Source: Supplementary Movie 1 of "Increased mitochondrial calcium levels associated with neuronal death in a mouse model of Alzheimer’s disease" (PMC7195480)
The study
The authors use intravital multiphoton microscopy to measure calcium inside neuronal mitochondria in the cortex of living, anaesthetised mice, and ask whether amyloid beta affects it in a mouse model of Alzheimer's disease.

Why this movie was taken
It is part of the validation of the sensor in the living brain, in a C57BL/6J mouse without disease. An AAV with the human synapsin promoter expresses the ratiometric FRET calcium sensor Yellow Cameleon 3.6, targeted to the mitochondria of neurons (2mtYC3.6). A higher YFP/CFP ratio means more mitochondrial calcium. The view is one pseudocoloured panel: colour codes the ratio (no colour bar is visible in the frames seen; presumably blue is low and red high), and brightness is the mean of the YFP and CFP signals. KCl, which depolarises neurons, is applied topically to the brain (300 mM in the related figure). The moment of application, frame interval, total duration and scale are not given for the movie; no clock or scale bar is visible in the frames seen.

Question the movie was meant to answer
Does the mitochondrial sensor signal change in cortical neurons when KCl is applied, and if so how, when and in which cells?

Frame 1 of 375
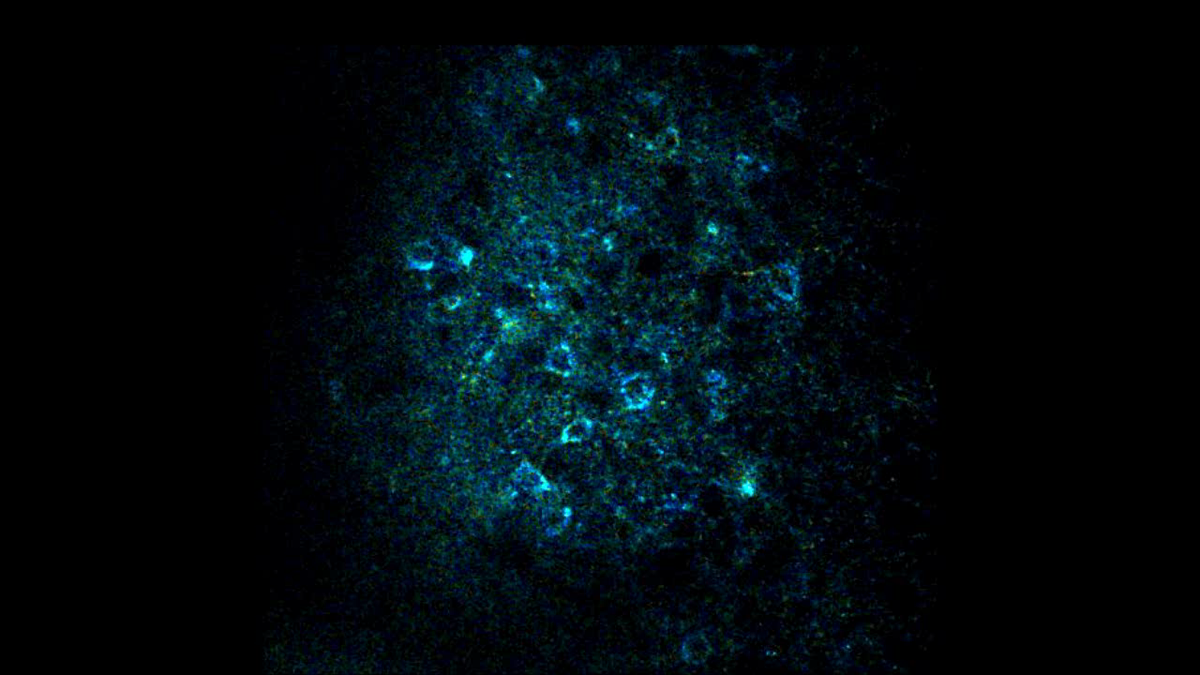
The neurons of this living mouse cortex appear to be at rest, with low calcium in their mitochondria: nearly every labelled cell body has a 2mtYC3.6 ratio toward the presumed low end of the scale. The sensor sits in the mitochondrial matrix, so the cell bodies appear as patchy rings, with mitochondria crowded into the thin cytoplasm around a dark, sensor-free nucleus. One triangular soma is probably a pyramidal neuron. The haze between somata is neuropil, where mitochondria supply dendrites and axons, and the dark gaps are probably unlabelled cells or vessels. A few compact spots and neuropil specks have a higher ratio; some may hold more calcium, but ratios from so few photons are noisy.

From other work, depolarisation opens voltage-gated calcium channels, and glutamate released by neighbours adds entry through NMDA receptors. Mitochondria take up part of that calcium through the uniporter, driven by their membrane potential, which boosts ATP production and buffers the cytosol; the sodium–calcium exchanger NCLX then slowly extrudes it. Topical KCl collapses the potassium gradient and should depolarise many neurons together. The test is whether the ratio rises within these perinuclear rings, in which cells, and whether it recovers. A single frame cannot establish how stable this baseline is.

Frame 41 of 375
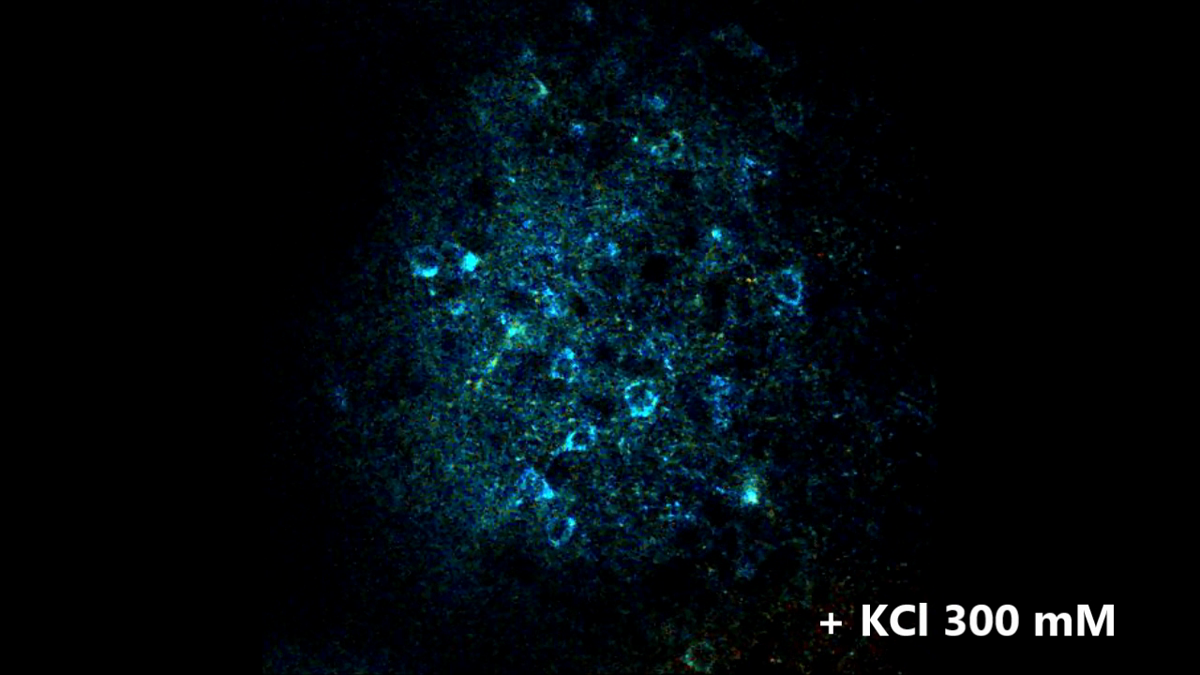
Mitochondria at one edge of the field are starting to load calcium while neurons elsewhere remain at rest. Up to frame 38 the perinuclear rings and neuropil keep their low 2mtYC3.6 ratio and their brightness, so the baseline is stable and the scattered high-ratio specks are mostly flicker or fixed local differences. The image that first appears at frame 39 and is still held at frame 41 shows the change: the isolated soma beyond the main cluster shifts upward to a low-to-intermediate ratio, and neuropil specks beside it reach the high end. The KCl label is drawn only at frame 41, over this same image, so it cannot time the application.

The ratio rises in a neighbouring patch of soma and neuropil together, which fits depolarisation opening calcium channels and the uniporter carrying some of that calcium into the matrix. The edge may simply receive potassium first by diffusion. Alternatively, it may be the front of a spreading depolarisation, which concentrated KCl triggers in other cortical experiments (PMC6734429); a front advancing cell by cell would favour that. The signal there is dim and rests on one acquired image, so it needs confirmation.

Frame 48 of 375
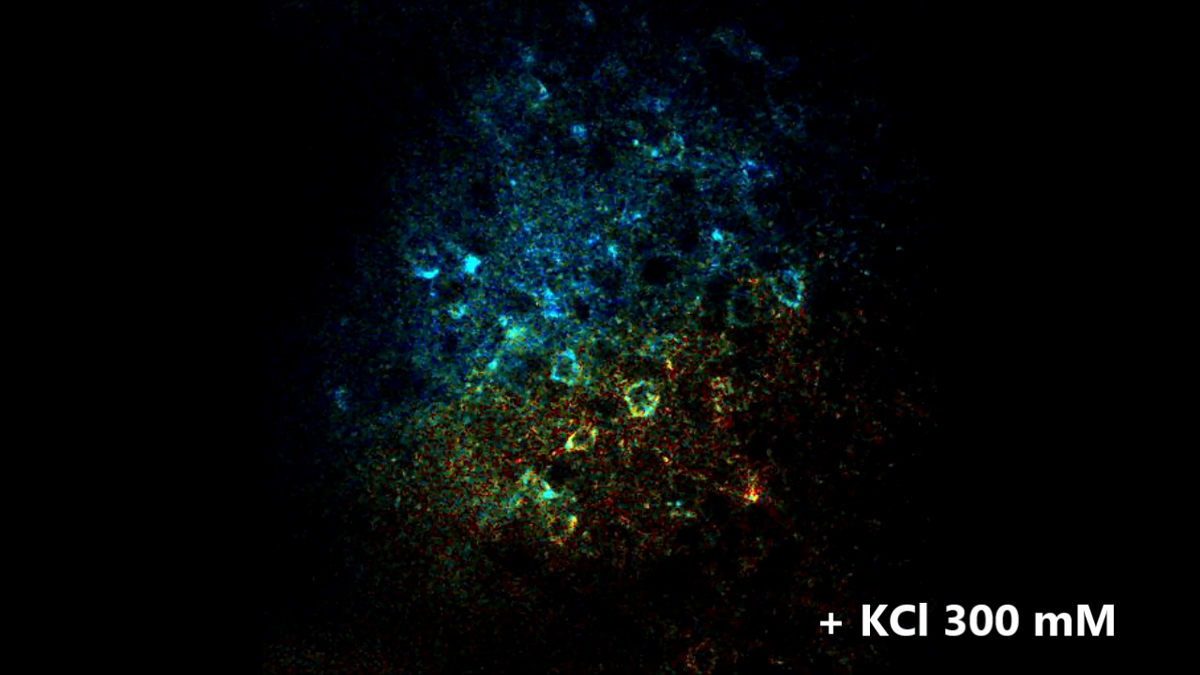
Mitochondrial calcium loading is now advancing across the cortex from the edge where it began, confirming the faint early rise there. By frame 48 the neurons and neuropil on that side have a raised 2mtYC3.6 ratio, while those beyond an oblique, fairly sharp border stay at their resting level. The advance from the edge to about mid-field takes a single acquired image. This front favours a spreading depolarisation over simultaneous depolarisation, although potassium diffusing in from the edge could also produce one. In other work, such waves spread as depolarised cells release potassium and glutamate that recruit their neighbours, and a KCl-induced calcium wave crossed mouse cortex at roughly 28 µm/s (PMC7262908). Without a frame interval or scale, the speed here stays unknown.

The responses differ within the recruited zone. Neuropil is ahead of the somata at nearly every distance behind the border, several perinuclear rings reach only intermediate ratios, and the triangular soma keeps a low-ratio patch; one compact bright structure does reach the high end. Thin processes probably load faster because they have more calcium-entry membrane per volume.

The tissue behind the front also dims, to about three quarters of its resting brightness, while the tissue ahead does not. The dimming therefore travels with the wave, probably through cell swelling, acidification or altered blood flow; the shift in energy transfer within the sensor may contribute.

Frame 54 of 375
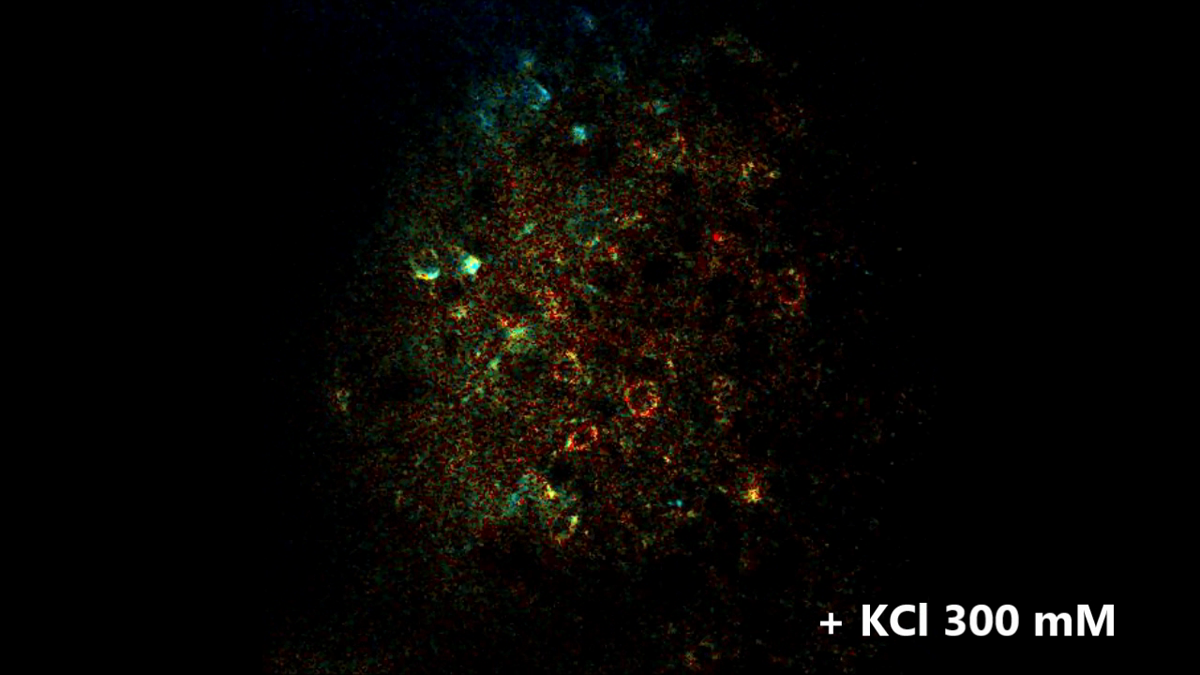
Mitochondrial calcium loading has now swept through most of the labelled cortex, leaving only the neuropil and a few cell bodies at the far edge with a low 2mtYC3.6 ratio. The front keeps its oblique orientation and has moved about six soma diameters in one acquired image. That is a coherent advance through many cells, as in a spreading depolarisation. Its first stretch was no shorter, and too few images catch it to tell a steady speed from the slowing expected if potassium simply diffused in.

The cell bodies catch up with their processes: a perinuclear ring at the earlier border goes from low to high, and its neighbour from intermediate to high, so rings and neuropil now differ little. Somatic mitochondria therefore do load strongly, just later than the first neuropil, probably because calcium takes longer to build up in the larger soma.

The response remains uneven. Two very bright bodies ahead of the earlier front reach only intermediate ratios; abundant sensor may buffer their calcium, they may be less healthy, or detector saturation may compress their ratio. No recovery is visible yet where loading began, which fits extrusion being slower than uptake. Dimming spreads with the front, and recruited tissue is down to about 60% of its resting brightness.

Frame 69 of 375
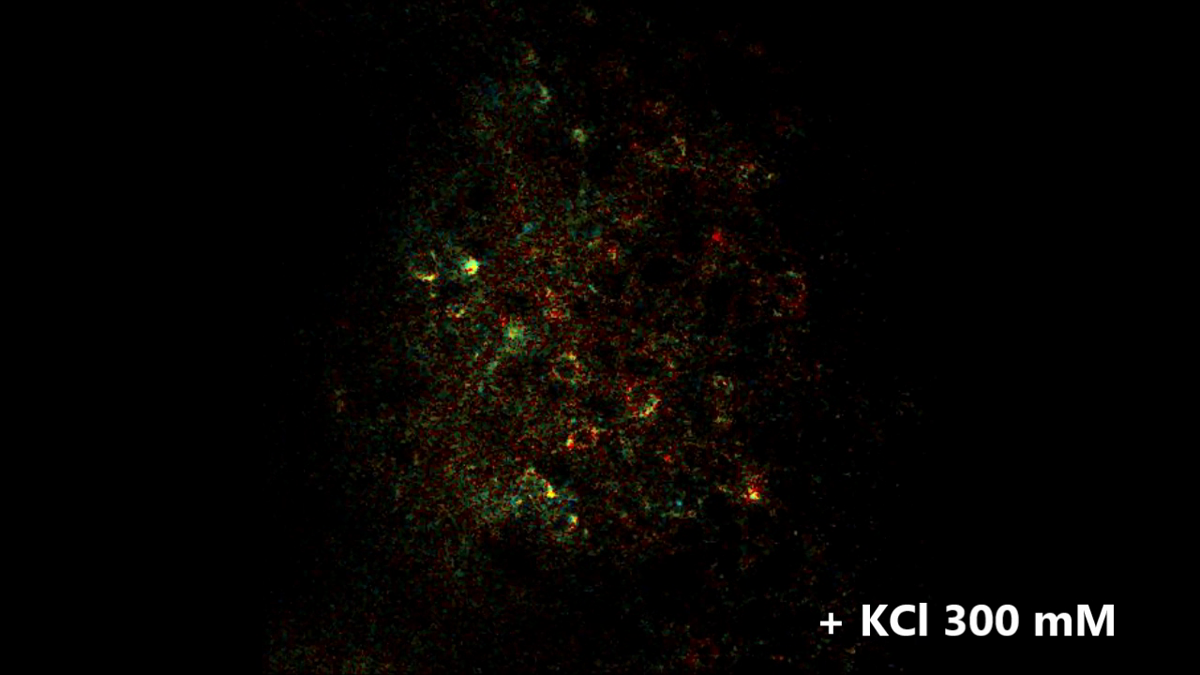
The wave of mitochondrial calcium loading has now crossed the whole labelled field. In the image that appears at frame 61, the last low-ratio somata and neuropil at the far edge have shifted to intermediate or high 2mtYC3.6 ratios, and they remain raised at frame 69. The two very bright cell bodies also keep loading, gaining high-ratio patches, so they were at least partly late rather than unresponsive. The triangular soma stays mostly intermediate to high.

No calcium release is detectable yet. The perinuclear rings look more speckled as they dim, but their average ratio holds, and the ratio of the whole tissue is still creeping up.

The tissue continues to dim after the wave has passed, to a little under half its resting brightness by frame 69. The loss began as the front reached each area and brightness had been almost steady before, so it is a tissue response rather than ordinary bleaching. The somatic pattern stays recognisable across the wave, so a sudden loss of focus does not explain it either. Swelling that scatters more light, reduced blood flow or acidification of the matrix could. In other work, spreading depolarisation brings water influx, intracellular acidification and shifts in blood flow (PMC6734429).

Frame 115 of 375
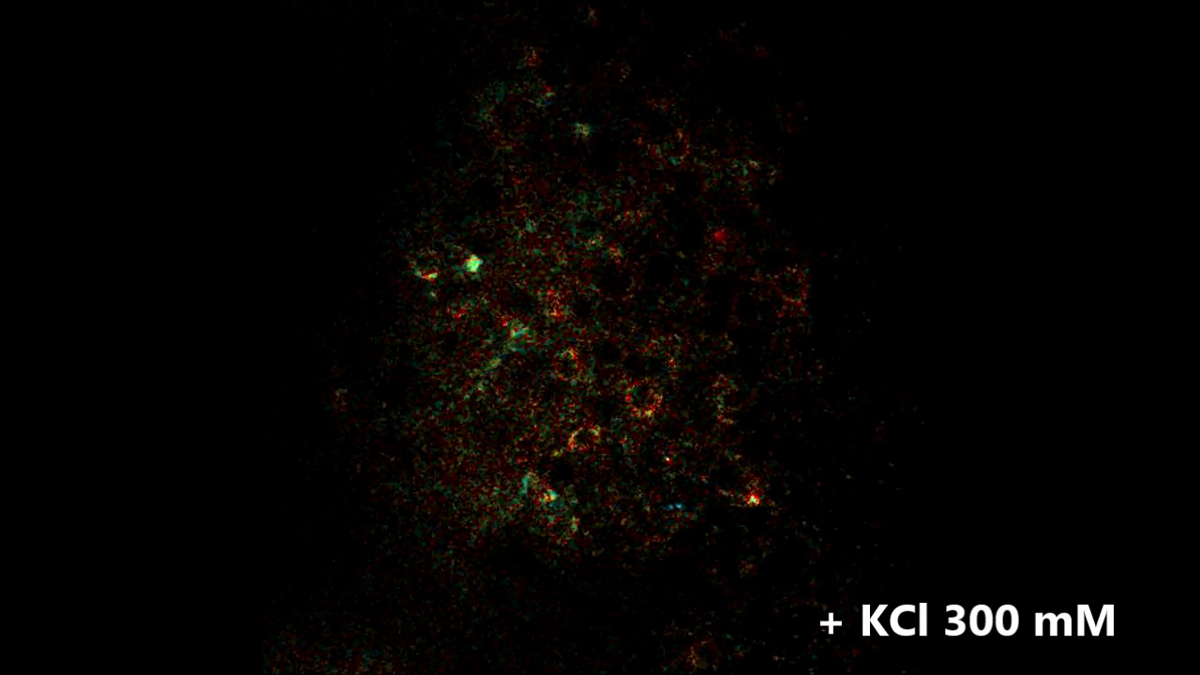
The neurons are holding the calcium their mitochondria took up: after the wave has passed, the 2mtYC3.6 ratio stays raised across the field and even edges upward. The perinuclear rings remain high through frame 115, with fluctuations but no fall. This plateau suggests that uptake keeps pace with extrusion. KCl remaining on the cortex may keep the neurons depolarised, and raised cytosolic sodium could slow NCLX, which relies on the sodium gradient and even normally carries calcium 10–100 times more slowly than the uniporter (PMC8172942). A nearly saturated sensor could also hide further change.

Differences between cells persist: the triangular soma and the upper very bright body stay mostly intermediate. The lower bright body loses signal and has a lower-ratio patch at frame 115, but one frame cannot establish calcium release.

The whole tissue keeps dimming, now more slowly, to about a third of its resting brightness. Some outlines change shape as the tissue creeps through focus, possibly from swelling, but the fall is shared by all regions and continues from the dimming that arrived with the wave. Bleaching may add to it.

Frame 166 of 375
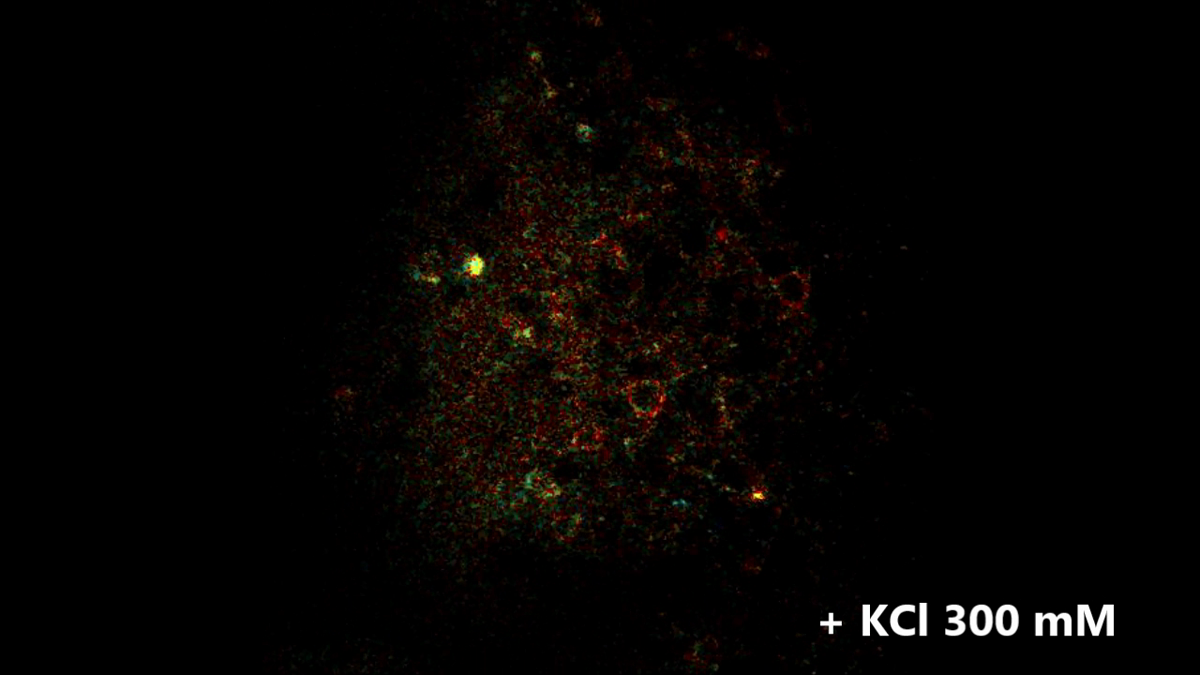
The neurons still show no recovery: their mitochondria hold the calcium they took up, and the tissue as a whole loads slightly more. The mean 2mtYC3.6 ratio creeps to its highest level so far by frame 166; the central ring stays at the high end and loses most of its intermediate patches, while the marginal ring and the surrounding neuropil also stay raised. Matrix calcium held this long suggests continued entry or slowed extrusion, and possibly mitochondrial stress, though nothing here tests mitochondrial function.

The dimming that came with the wave ends. Brightness bottoms out at about 30% of its resting value near frames 136–144 and then starts to climb. Bleached sensor would not brighten again, so part of the loss is reversible, as expected if swelling, pH or blood flow is beginning to normalise. Matrix calcium does not follow it down.

The upper very bright body moves slightly toward a higher ratio; slow loading fits heavy sensor buffering. The lower bright body stays mixed, giving no sign of progressive release. A small pair of spots rises only to a low-to-intermediate ratio, far below its neighbours, and may be partly autofluorescent material or weakly responding mitochondria.

The triangular soma and its process fade while the central ring sharpens, which shows that the tissue is also moving slowly through focus.

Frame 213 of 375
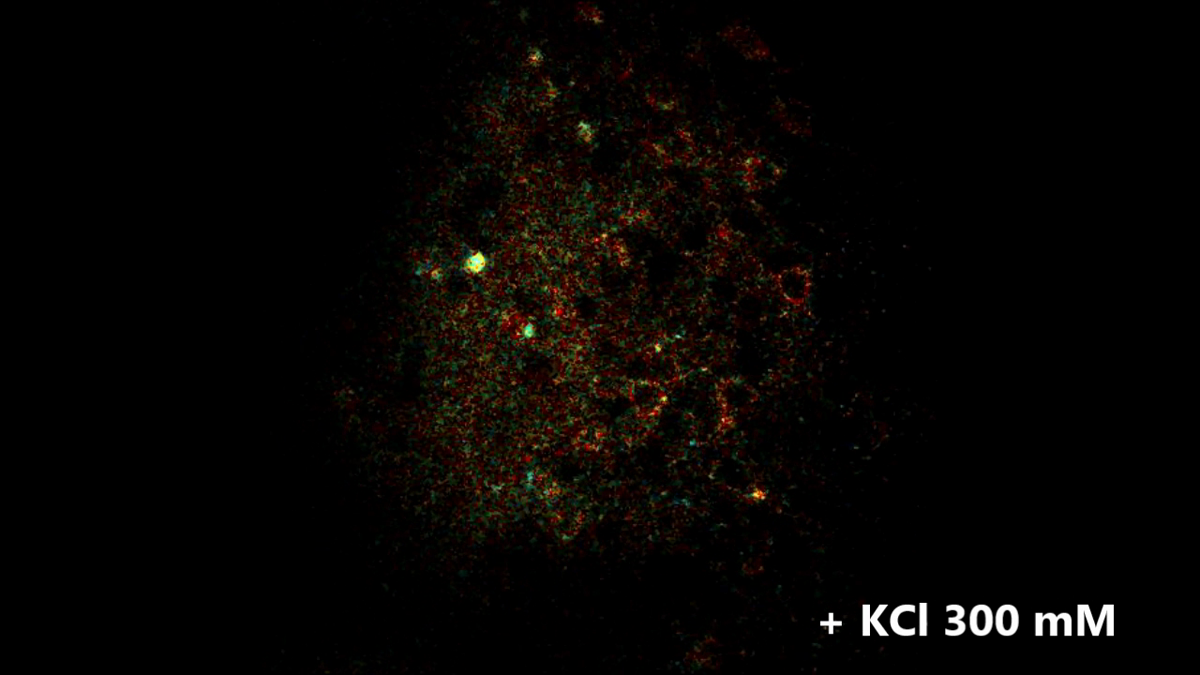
The neurons still hold most of the calcium their mitochondria took up, but the plateau is just beginning to slope downward. By frame 213 the mean 2mtYC3.6 ratio is slightly below its highest level, and the neuropil accounts for much of the fall; the change is small but carried by several successive images. Efflux through NCLX may now be starting to outrun uptake in thin processes. The marginal ring keeps a high ratio and no second wave crosses the field.

The tissue meanwhile brightens steadily, from about a third to more than 40% of its resting level, so whatever dimmed the sensor signal behind the wave is reversing well before matrix calcium does. Fading swelling or acidification, or restored blood flow, would fit.

The central ring stays mostly high until about frame 203, then breaks up and gains a few intermediate spots. Its average ratio barely changes, and its outline is lost as a neighbouring soma and a ring near the upper edge become clearer, so movement of other mitochondria into focus explains this better than calcium release from one cell.

The upper very bright body no longer moves toward a higher ratio. A small compact body between it and the central ring varies between low-to-intermediate and intermediate ratios without a clear trend.

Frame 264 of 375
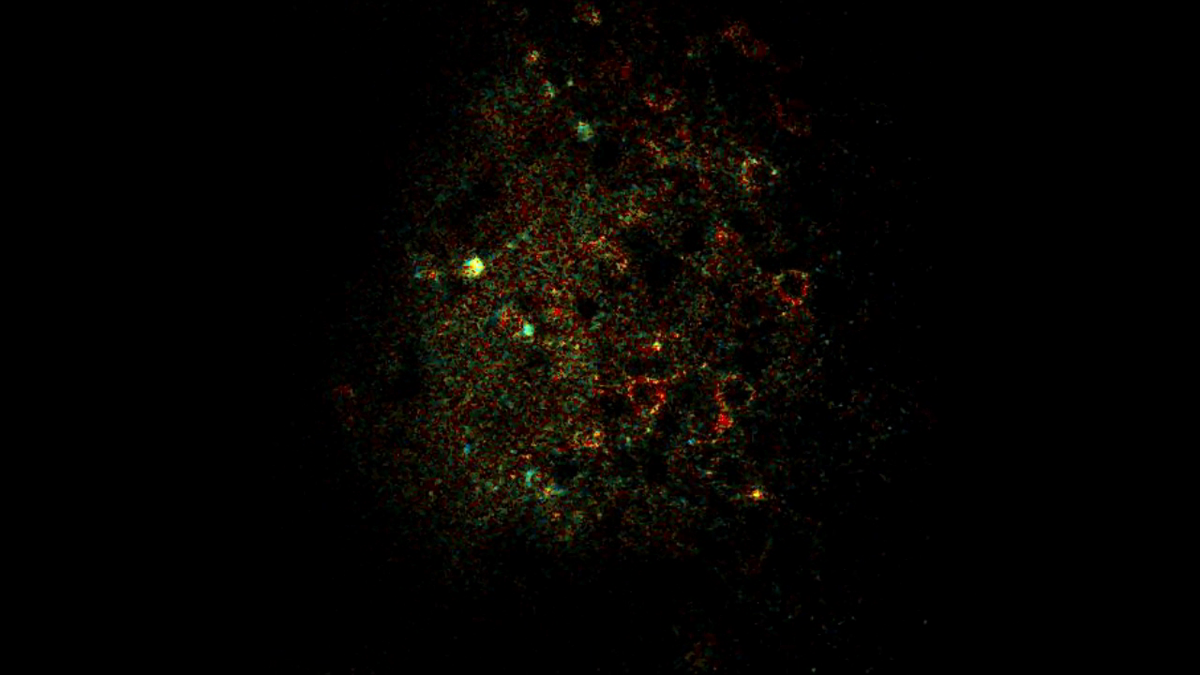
The neurons are now releasing calcium from their mitochondria, slowly and across most of the tissue. The mean 2mtYC3.6 ratio falls steadily through frame 264, and the neuropil leads: low-to-intermediate specks increase throughout, while many high-ratio specks remain. The fall is not greatest where the wave arrived first or last, so recovery does not travel as a front. Thin processes probably recover before somata because their small volume clears cytosolic calcium faster and so reduces mitochondrial uptake.

The distinct cell bodies lag. The central ring is clear again from about frame 221 and remains as high as before, so its break-up near frame 213 was movement through focus. Its neighbour also sharpens into a ring with a high-ratio base. The marginal ring loses only a little from the top of the scale.

The tissue brightens to about half its resting level by frame 256 and then levels off. More signal reduces photon noise, but the ratio keeps dropping after brightness has levelled, so better counting alone does not explain the fall.

The KCl label disappears at frame 250. Whether that marks washout is unknown; the decline had already begun and no abrupt response accompanies it.

